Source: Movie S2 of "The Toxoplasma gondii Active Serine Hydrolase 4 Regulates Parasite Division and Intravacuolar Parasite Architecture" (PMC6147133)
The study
The authors delete the ASH4 gene from the intracellular parasite Toxoplasma gondii (RH Δku80 strain) and test what the enzyme does in the parasite's growth cycle inside host cells.

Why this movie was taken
It shows the deletion strain (Δash4); a companion movie shows wild-type parasites. The parasites express cytosolic Tandem Tomato (shown in grey, bright on dark), which fills the parasite body. They live in vacuoles inside human foreskin fibroblasts, which carry no label. Live epifluorescence imaging at 37°C and 5% CO2, started 6 to 8 h after infection. Single panel, one image every 10 min; the printed clock runs from 20 to 800 min. Scale bar 5 µm. The caption mentions an arrow on the first frame marking the parasites followed in a figure; it is not visible in the frame supplied. The strain is known from the caption and file order only, as no label in the frames gives it.

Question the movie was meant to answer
How do Δash4 parasites divide, and how are they positioned relative to one another within the vacuole over time?

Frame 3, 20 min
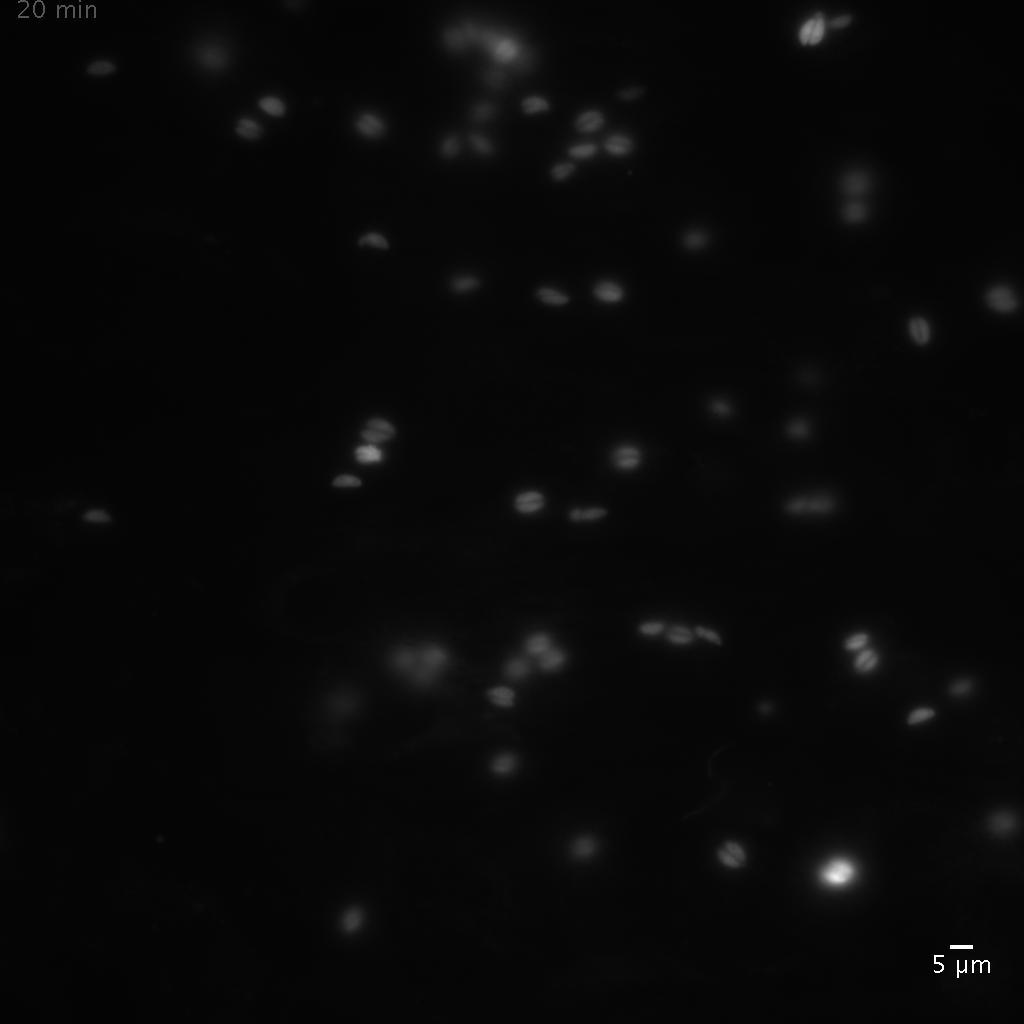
Toxoplasma tachyzoites are growing inside unlabelled human fibroblasts, each parasite or small clone enclosed in a parasitophorous vacuole whose membrane is not visible here; only the parasite cytosol is seen, filled with Tandem Tomato. In normal tachyzoites, known from other work, division occurs by endodyogeny: two daughters assemble inside the mother, take over her contents and emerge, staying joined at their basal ends through a residual body. RH parasites repeat this roughly every 6 to 8 h, largely in synchrony within a vacuole, so clones step through 2, 4 and 8 cells and typically radiate as a rosette. The movie asks whether parasites lacking the serine hydrolase ASH4 still divide this way and keep that arrangement.

At this point the Δash4 clones are very young. Many vacuoles hold two slender parasites lying side by side along their lengths, each about 6 µm long, as expected after one division; others appear to hold a single crescent-shaped parasite. The mutant has therefore invaded and probably completed its first division in many vacuoles, with sisters still closely paired. Neighbouring pairs, such as the short chain of three bodies, are probably separate vacuoles, perhaps sharing a host cell. Blurred clusters lie out of focus and cannot be counted. No rosette is resolvable yet, so organisation remains untested.

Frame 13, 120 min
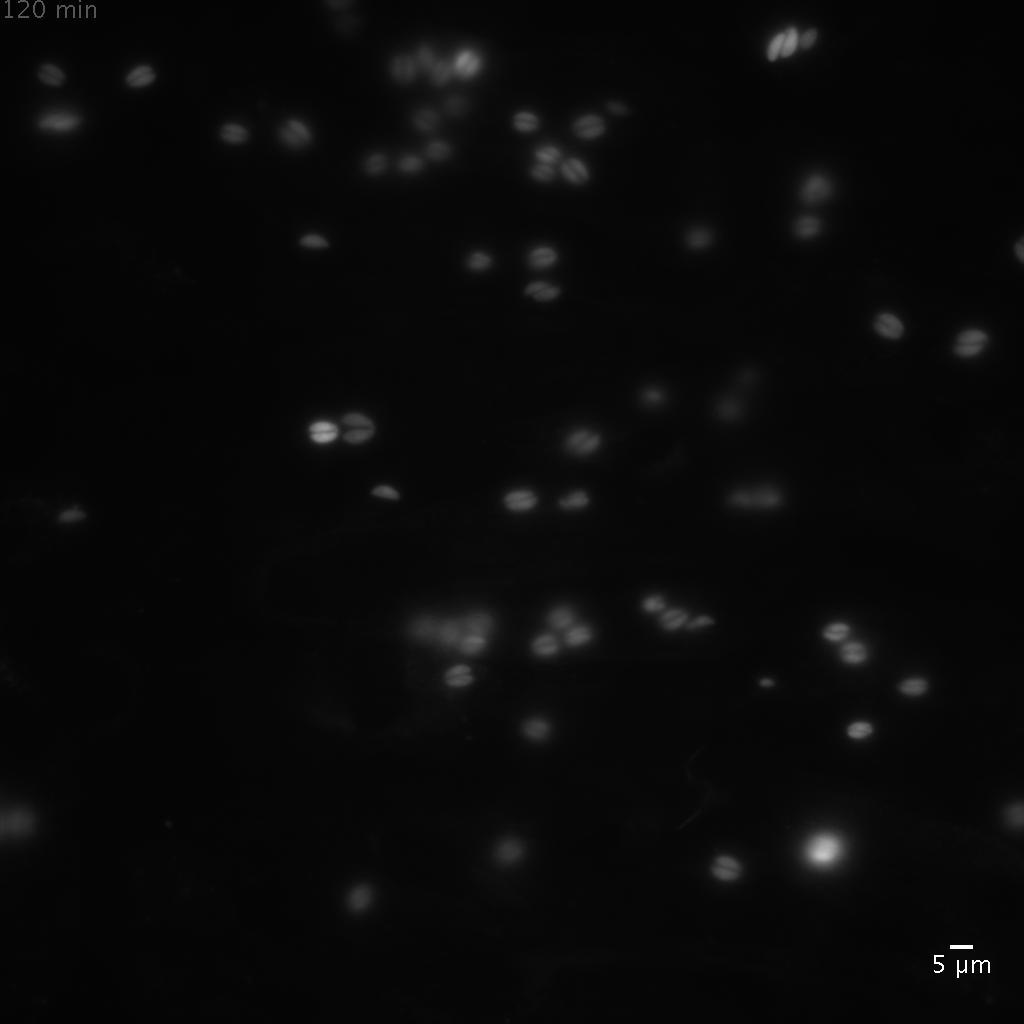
The Δash4 parasites are mostly between divisions: over these 100 min I can follow no vacuole clearly from two parasites to four. Clones already at the two-cell stage keep their sisters side by side, and a few pairs look slightly fuller, suggesting growth. At least one late clone probably makes its first division now: a crescent-shaped parasite at lower right stays single until about 80 min, turns wedge-shaped at 90 to 110 min and shows two parallel sisters by 120 min. Several other crescents still appear single, so clones differ in stage, perhaps because they invaded at different times, though a sister hidden behind another cannot be excluded. With a cycle of roughly 6 to 8 h, a pause this long in the pairs is expected and does not indicate slow replication. Early daughter budding could also escape a cytosolic marker.

Whole vacuoles do move. The bright pair and its neighbour swing from stacked to side by side, while the nearby single parasite passes to their other side. Sisters travel and turn together, so each pair stays together as a unit; migration of the host fibroblasts or transport inside them probably drives this. Loss of ASH4 has not visibly disrupted pairing, but the four-cell stage remains the real test.

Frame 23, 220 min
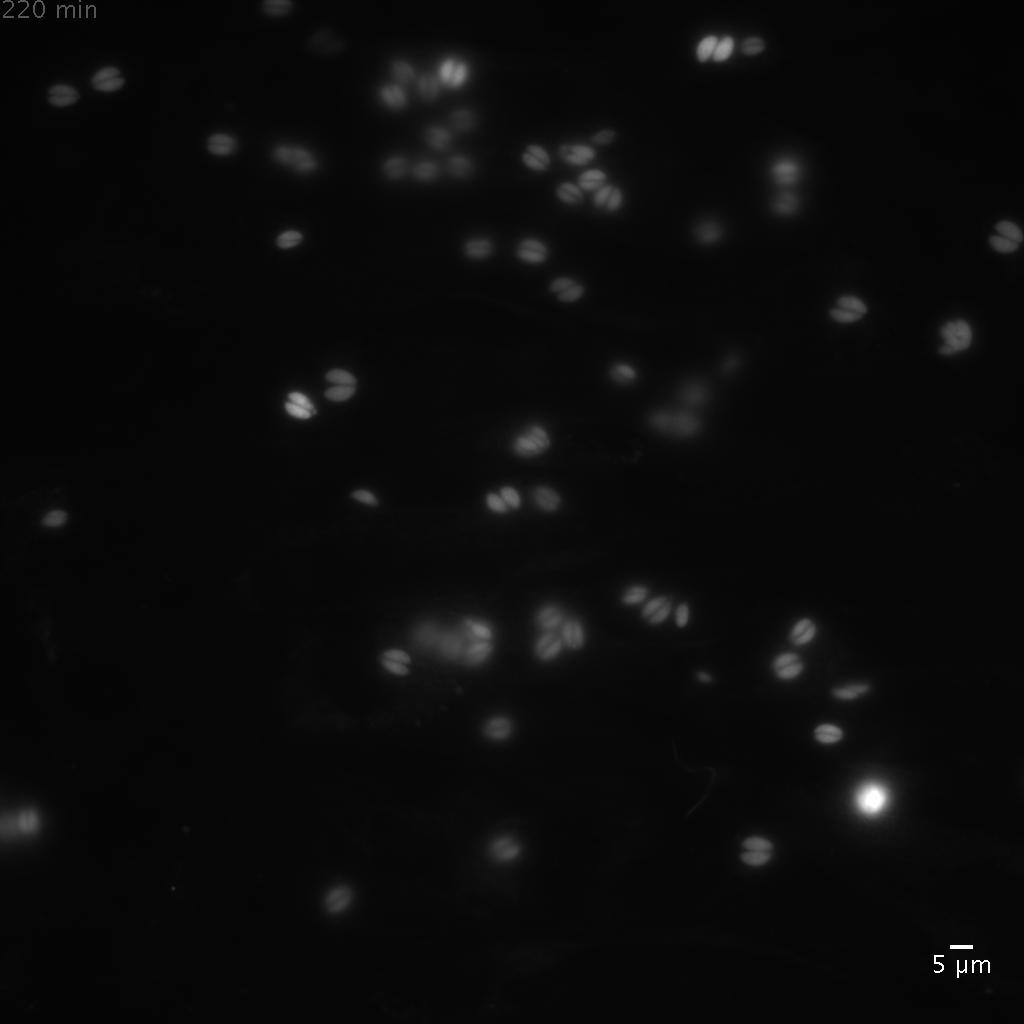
The first Δash4 clones are probably entering their second division, while most others are still growing toward it. In the pair near the right edge, two sisters lay neatly parallel until about 200 min; by 220 min they form a rounder, notched group with more than two lobes. A central clone first splays into a V by about 170 min, then becomes multi-lobed by 200 to 220 min. This fits daughters emerging from both mothers nearly together, but four separate bodies cannot yet be counted and tilting could contribute.

Elsewhere, sisters become plumper and bow apart, as in the dimmer of the two neighbouring left-hand pairs, probably as they accumulate cytoplasm and build daughters that Tandem Tomato cannot reveal.

One apparent single parasite in the upper left now shows two bodies; it either divided or turned to expose a hidden sister. Others still look single. Δash4 parasites therefore seem able to start another division round, but their four-cell arrangement is unresolved.

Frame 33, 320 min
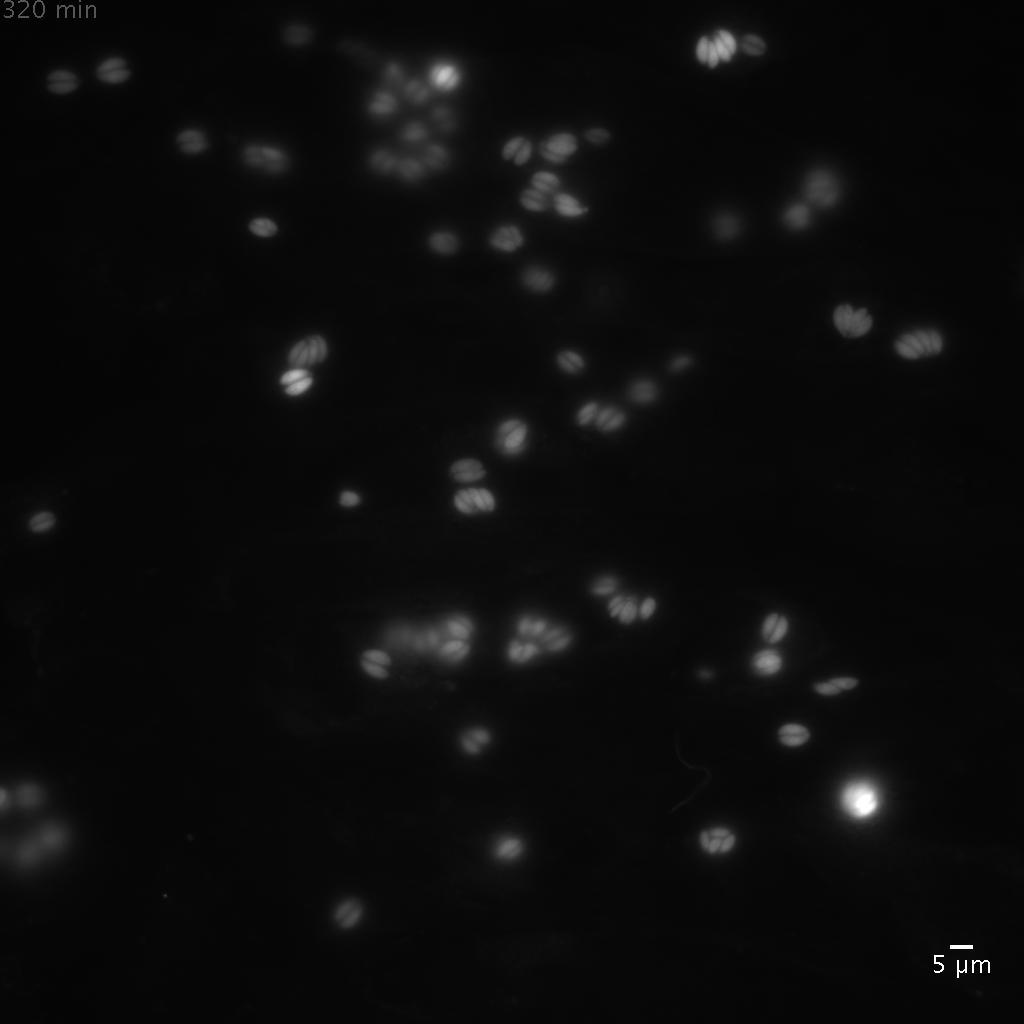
The Δash4 parasites are now completing a second division in many vacuoles, so deleting ASH4 does not block endodyogeny; at least seven clones double between about 230 and 320 min. The clearest case is the lower-right clone: two sisters stay parallel until about 250 min, splay at 270 to 280 min and show four lobes by 300 min. The clone beside the right-edge one first slides its sisters apart (230 to 260 min), then breaks into many small lobes at 270 to 280 min and opens into a four-cell, heart-shaped group by 300 min. That visible phase lasts only 20 to 30 min because it probably captures only daughter emergence, after hidden assembly inside the mothers. The near-simultaneous doubling suggests sisters remain synchronised.

The right-edge clone, multi-lobed at 220 min, resolves into about four bodies in a row, supporting the earlier reading of division. The dimmer left-hand clone and one near the centre also form side-by-side stacks, whereas the lower-right clone is more splayed. No clear rosette has formed, but four cells is early and tilt affects these views, so a positioning defect is not established.

The left clone's brighter neighbour still has two cells, as do many others, so vacuoles cycle independently.

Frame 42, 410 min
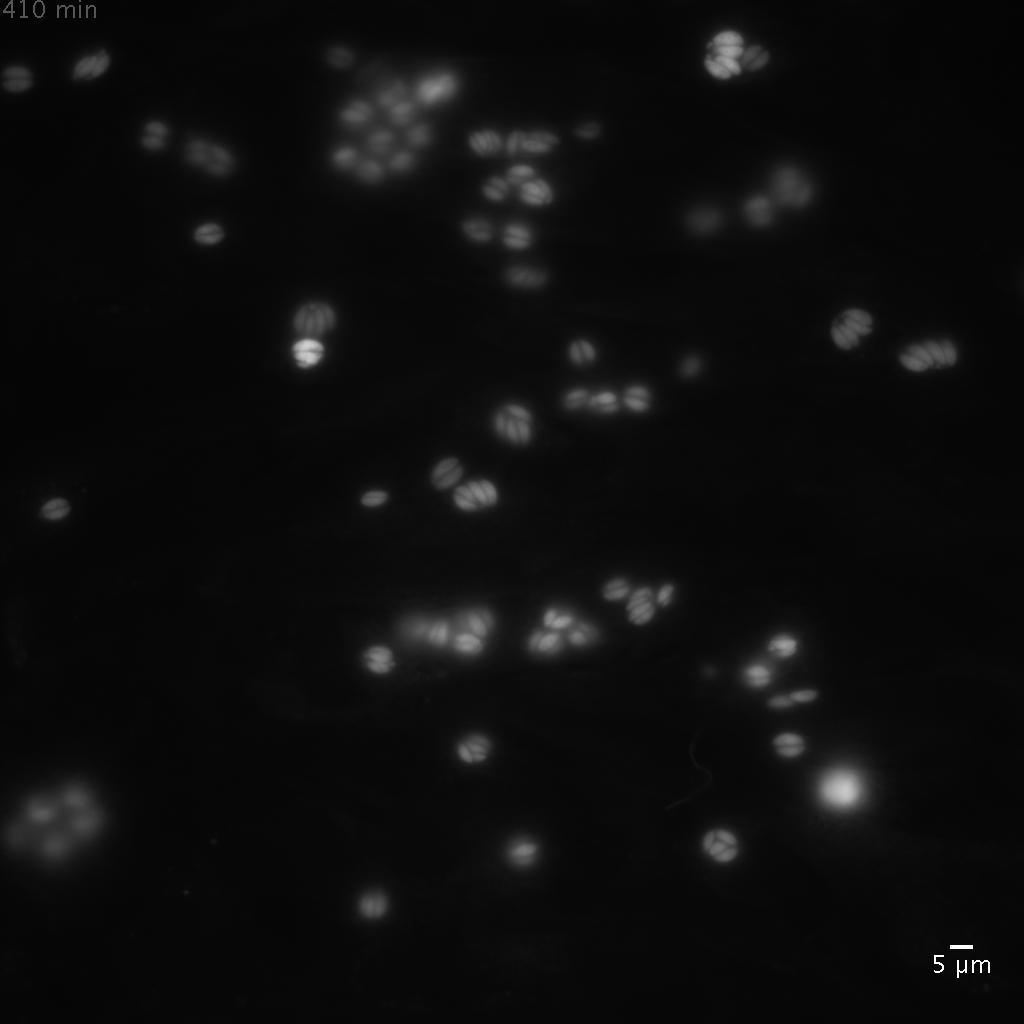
The Δash4 clones continue their second division one vacuole at a time, so the mutant's asynchrony lies between vacuoles rather than being a general arrest. In the upper middle, the left clone of the top pair keeps two sisters until about 350 min, splays them at 360 min, breaks into several lobes at 370 min and forms a narrow four-cell group by about 390 to 410 min. A clone at the left of the lower central cluster does much the same at 370 to 390 min. Sisters part just before the daughters emerge, as in earlier clones, so splaying may announce the end of the cycle. The left clone's bright neighbour holds two cells until 400 min and shows an extra lobe at 410 min, probably beginning its own round.

Clones that doubled earlier have not visibly doubled again and are probably in the growth phase before a third round. They rearrange instead. The right-edge clone keeps its side-by-side row after nearly 190 min, which shows that this arrangement can persist; its four-cell neighbour swings from a heart shape into two parallel pairs and then a fan; and the central clone that divided at about 210 min turns until all four cells come into view by 360 min. The lower-right clone rounds up into a compact group with radiating clefts. Arrangement therefore varies, although viewing angle contributes.

One slender pair at lower right slides toward an end-to-end alignment, perhaps with its basal ends still joined.

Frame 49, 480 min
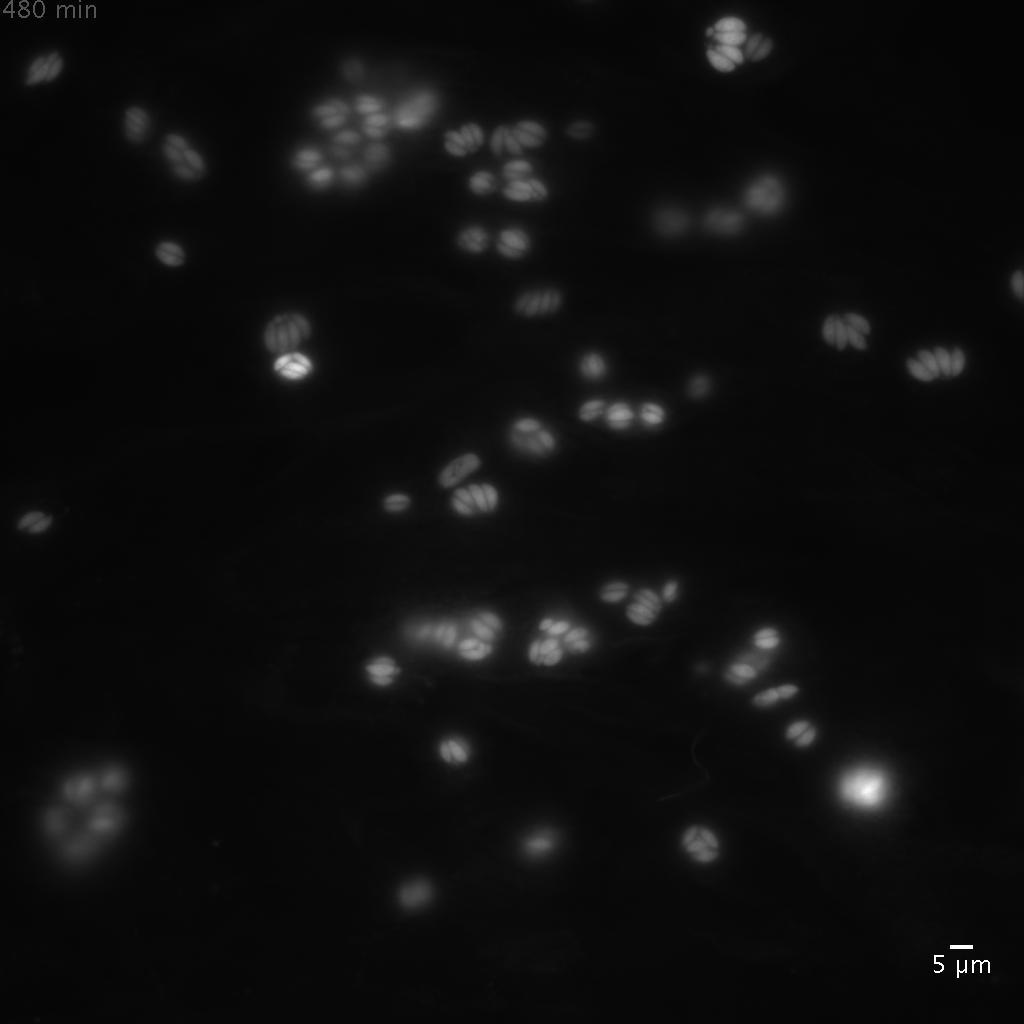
The Δash4 parasites are still working through the two-to-four-cell round, and no vacuole can be followed convincingly to eight. The left clone's bright neighbour divides: its two cells give way between 410 and 420 min to a crossed group, and by 470 to 480 min four bodies can be separated. Its daughters lie at angles to one another, unlike the side-by-side row in the adjacent clone, although both are four-cell groups. A central pair stays neatly parallel until 460 min, breaks into several lobes at 470 min and stretches into a long group with a dark centre by 480 min. Its daughters have probably emerged, but four cells cannot yet be counted.

Clones that doubled earlier look more like growing four-cell groups. The right-edge clone keeps its row about 260 min after its probable division, with clearer gaps between plump cells, while its neighbour opens into an uneven fan. In the upper middle, two four-cell rows become easier to count as their cells thicken or come into focus. The lower-right clone stays compact with radiating clefts, so the mutant's arrangements remain mixed rather than uniformly disordered.

The slender lower-right sisters remain nearly end to end, so their shift was not momentary.

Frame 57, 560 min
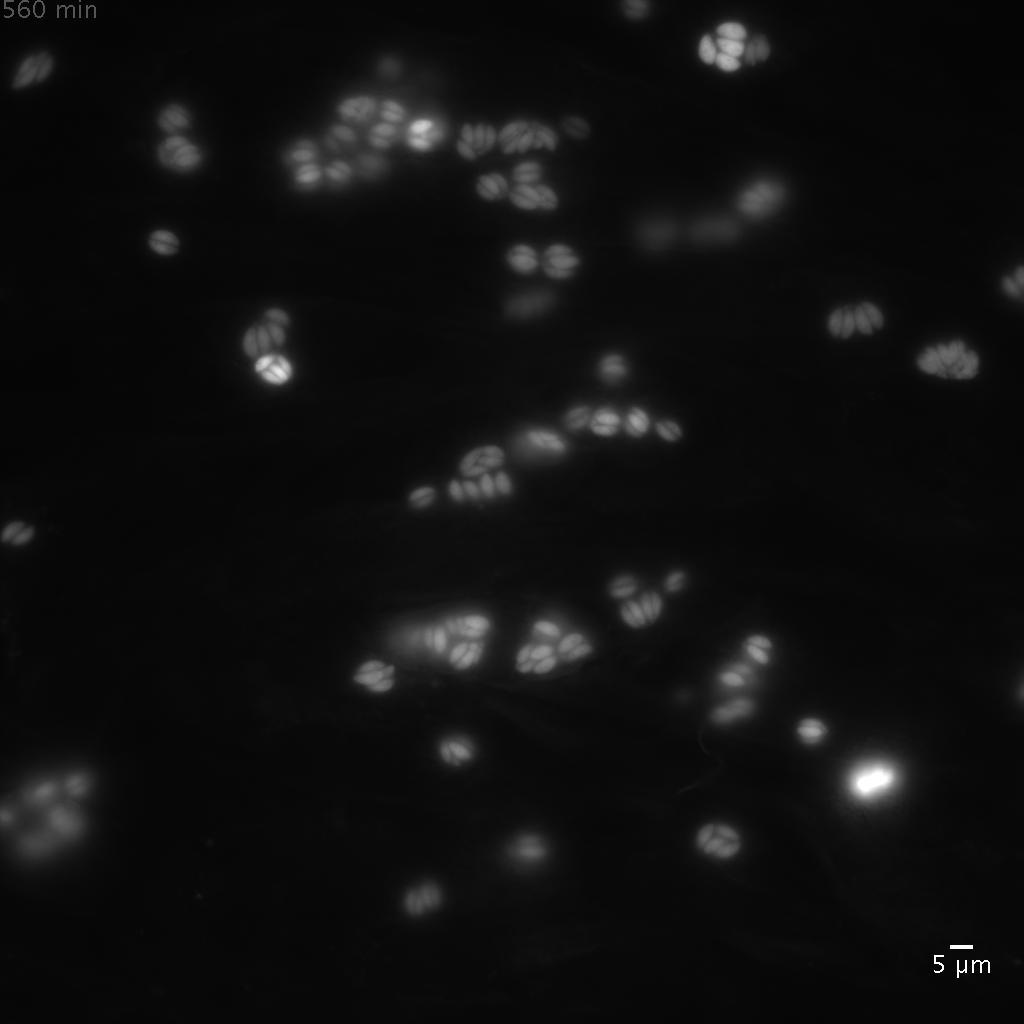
The Δash4 parasites are probably entering a third division, the first convincing sign of a step beyond four cells. The right-edge clone keeps its four-cell row through about 530 min, then by 550 min becomes a broader, crowded group with more than four lobes. That is roughly 5.5 h after its previous doubling, close to a normal RH cycle, so losing ASH4 has not obviously slowed this clone. Eight bodies cannot be counted yet. An upper-middle clone similarly broadens into a many-lobed arc by 540 to 550 min.

Later clones are only now reaching four. The lower-right clone that began as a single crescent turns its two sisters upright at 490 to 500 min and becomes multi-lobed at 510 min. The central pair that broke into lobes at 470 min opens to about four bodies by 530 min, confirming its division. The left clone's bright neighbour holds its four crossing cells.

Elsewhere, cells rearrange without evident division. A compact central stack of four spreads by 510 min into a row with clear gaps, and an end cell of the dim left clone shifts outward by 550 min. Sisters may be only loosely tethered, although host-cell movement or tilt could also separate them.

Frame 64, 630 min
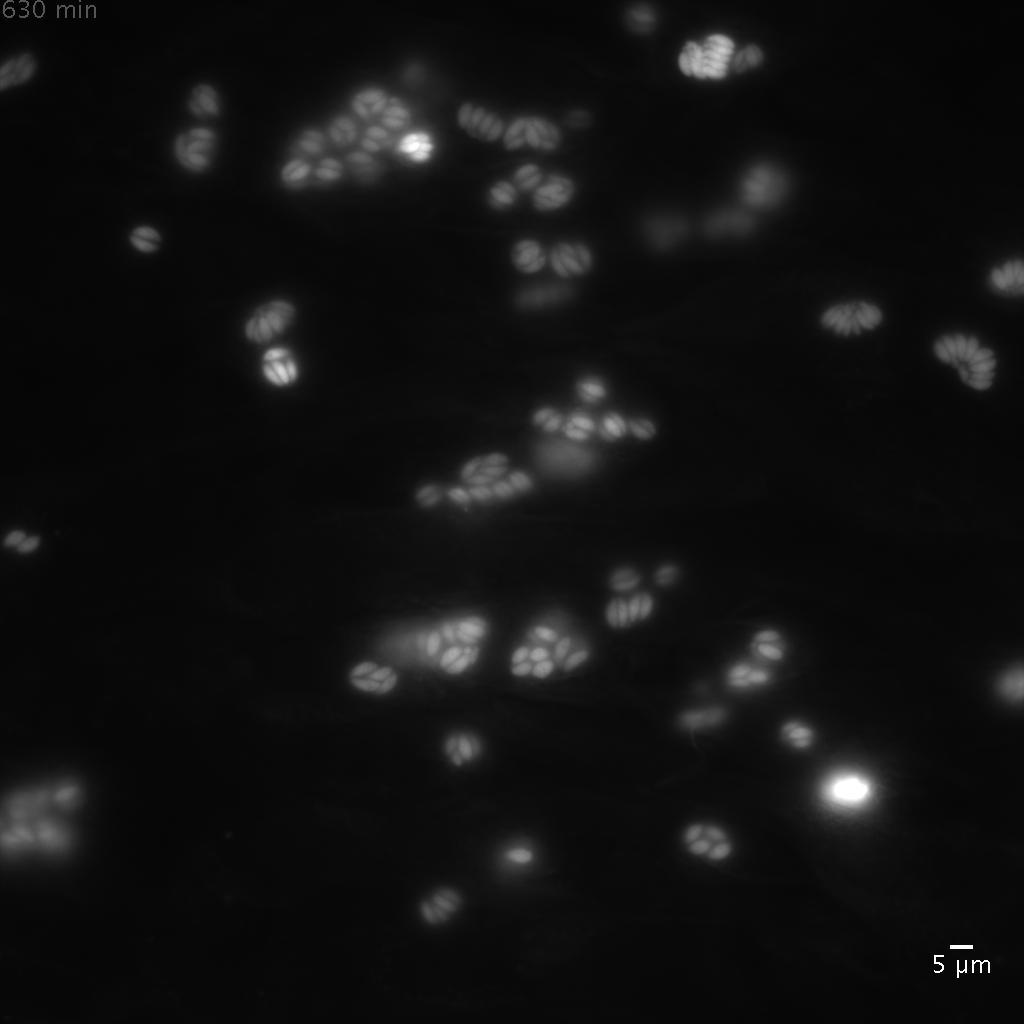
The Δash4 parasites complete a third division in several vacuoles, so they can reach about eight cells without forming a closed rosette. The right-edge clone, crowded at 560 min, opens by 600 to 630 min into a curved row of about eight slender, parallel parasites. Its neighbour keeps four plump cells to 600 min, then becomes many narrow ones between 610 and 630 min. The bright top clone breaks up at 570 to 580 min and reforms as two stacks of narrower bodies. In each, plump mothers are replaced within 20 to 30 min by slimmer daughters, about 5.5 h after the previous doubling.

The dim left clone also probably divides: its displaced end cell is still visible at 570 min, its bodies break up at about 590 min, and a larger group of narrower cells follows by 630 min. In the central row of four, clefts appear within the cells at 590 to 600 min while the row tilts toward a string, so its mothers may be giving rise to daughter pairs; tilt and blur make this one less certain.

Other vacuoles lag. The clone right of centre still has four plump, parallel cells. Vacuoles in one field therefore span the four- to eight-cell stages, while rows, stacks and strings all occur; a rosette defect needs the wild-type comparison.

